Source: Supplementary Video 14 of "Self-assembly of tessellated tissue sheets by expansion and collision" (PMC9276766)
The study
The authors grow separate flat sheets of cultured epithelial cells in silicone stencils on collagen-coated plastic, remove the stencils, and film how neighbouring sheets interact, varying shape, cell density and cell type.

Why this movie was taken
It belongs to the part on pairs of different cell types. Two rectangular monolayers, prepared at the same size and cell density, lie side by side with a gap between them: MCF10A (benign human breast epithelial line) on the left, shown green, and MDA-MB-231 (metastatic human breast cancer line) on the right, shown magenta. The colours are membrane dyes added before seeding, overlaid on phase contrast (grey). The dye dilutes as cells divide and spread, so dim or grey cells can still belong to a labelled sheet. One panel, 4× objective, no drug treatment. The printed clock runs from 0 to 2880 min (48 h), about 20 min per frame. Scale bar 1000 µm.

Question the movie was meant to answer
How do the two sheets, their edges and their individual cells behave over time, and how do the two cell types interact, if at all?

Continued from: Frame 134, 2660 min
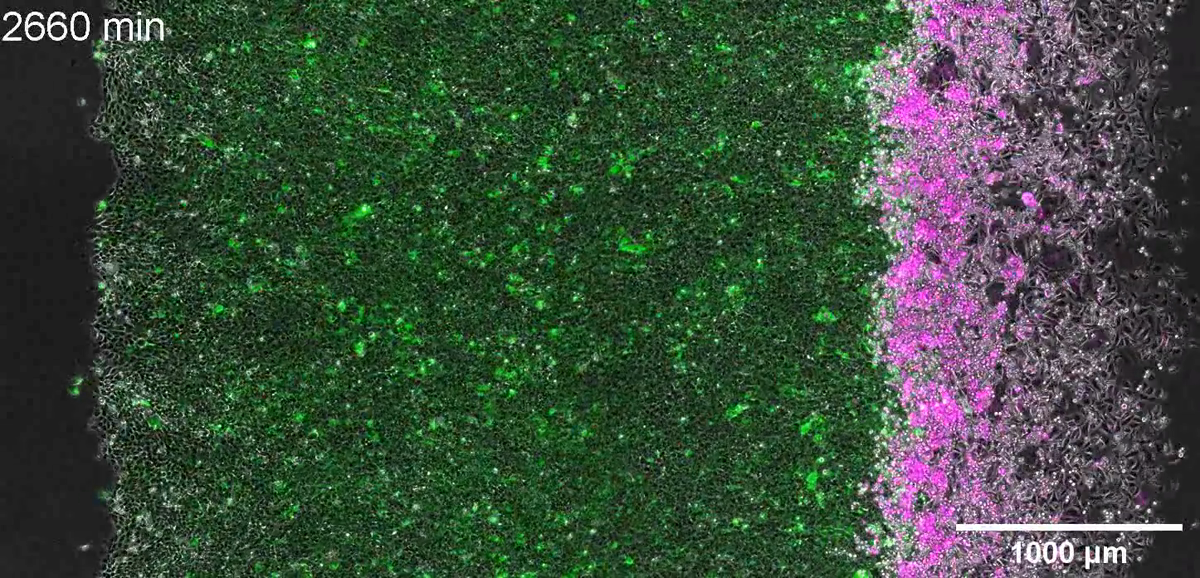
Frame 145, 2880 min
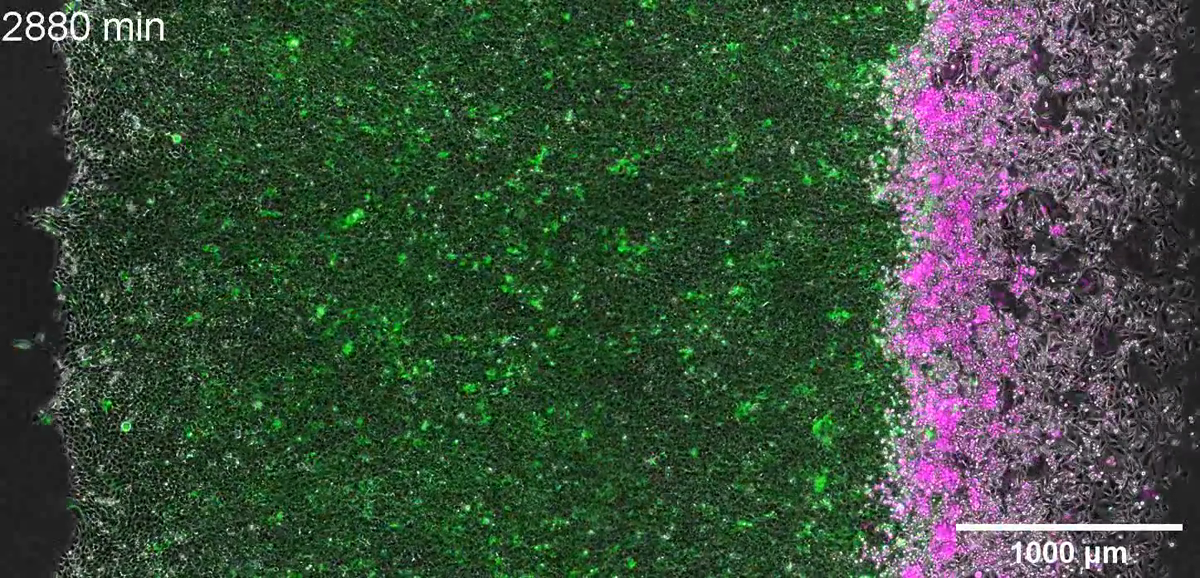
The MCF10A sheet is still displacing its neighbour when the movie ends, with no sign of a stable standoff. The shared border gains another 35–65 µm over most of its length, about 15 µm/h, for roughly 700 µm since the sheets met. Segregation still dominates, though a few MCF10A-labelled patches lie among the bright MDA-MB-231 cells, at least two of them carried along for hours; these could be slight mixing or cells lying on top.

The MDA-MB-231 cells keep yielding by crowding: a hole in the dense band shifts about 60–80 µm with the border. Farther out, gaps reopen after about 2800 min, some around labelled material, so that filling was not permanent and sparse cells still part easily. Their outer margin creeps on, reaching the edge of the field.

The MCF10A free front gains about 160–170 µm, at roughly 45 µm/h, widening the continuous sheet to nearly 3700 µm and sprouting a new small finger. A detached pair splits: one cell crawls ahead while the front nearly reaches the other. Bright groups near the border drift 50–65 µm toward the neighbour; the central group stays fixed, confirming the balance point. It lies within about 200 µm of the strip's original midline.

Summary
MCF10A cells expand as one connected, dividing or stretching sheet, while MDA-MB-231 cells disperse as a loose crowd. Both start as strips about 700–750 µm wide (0 min) and spread into bare collagen, MDA-MB-231 sooner but with a ragged edge and holes. They touch at about 420–460 min and have closed the gap by 780 min. From then on MCF10A cells displace their neighbour: the shared border moves about 700 µm by 2880 min, at about 22 µm/h at first and 15 at the end. The MDA-MB-231 cells beside it pack into a dense band (clear at 1200–1420 min, broader at 1940 min), while those farther out stay spindly and creep outward, so their strip keeps a width near 1250–1300 µm. Inside the MCF10A sheet the collision is followed by a recoil: between about 1400 and 2000 min, cells well behind the border drift back toward the free edge, then resume moving toward the neighbour. The MCF10A free front averages above 40 µm/h, and its sheet reaches nearly 3700 µm. Cohesion probably lets MCF10A cells push together while weakly attached cells yield locally, but no adhesion or force was measured.

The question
Clearly for behaviour, only partly for mechanism. The two types meet, stay largely segregated, and MCF10A displaces MDA-MB-231; comparing 780, 1420, 1940 and 2880 min shows this. The MCF10A edge is continuous with small fingers and a few detached cells; the MDA-MB-231 edge is ragged and sheds single cells. MCF10A cells spread away from a near-stationary interior region, whereas MDA-MB-231 cells crowd at the border and part farther out. Segregation is not perfect: one MCF10A cell strays about 100–150 µm into the neighbour at 580–900 min before the border reaches it, and from about 2200 min small MCF10A-labelled patches travel with the MDA-MB-231 band while the border roughens and the two labels overlap more.

Other movies of the study narrow the reading. Two MCF10A sheets hold their border almost still, so the displacement here depends on the partner. MCF7 cells, which keep E-cadherin [PMC6875428], expand more slowly than MCF10A yet push them back, so expansion speed does not decide the winner. Sheets of MDCK cells that differ only in density also shift their border, so adhesion need not differ either. This movie cannot separate pushing from MDA-MB-231 cells retreating, or adhesion from crowding and division, and there is no MDA-MB-231 pair for comparison.

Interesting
1. MDA-MB-231 label, widespread at 0 min, ends concentrated in the crowded band while outer cells look nearly unlabelled. Crowding may suppress division and so preserve dye, although packing alone brightens a region and labelled cells may have been swept together. The two-MCF10A movie shows a similar gradient, brightest at the contact border, so it is probably a general result of one side being blocked and the other free. Moderately sure of the pattern, unsure of the cause. Test: EdU or FUCCI by distance from the border, with a nuclear label that does not dilute.

2. The MCF10A flow reverses and recovers. Its dividing point sits near the strip's original midline, moves to within about 600 µm of the border at 1420–1940 min, and returns to the midline, about 1200–1350 µm behind the border, by the end. Two MCF10A sheets also reverse after meeting, but there the flow stays reversed while filmed; here it recovers, perhaps because MDA-MB-231 cells give way. Sure of the reversal, unsure of the reason for recovery. Test: velocity and traction mapping with partners of graded stiffness or density.

3. A refractile rim thickens along the border from about 1660 min and carries both labels; two MCF10A sheets show no such rim. It could be rounded, piled-up, extruded or dying cells of either line. Sure of the rim, unsure of its identity. Test: confocal sections with caspase, E-cadherin and stable lineage markers.

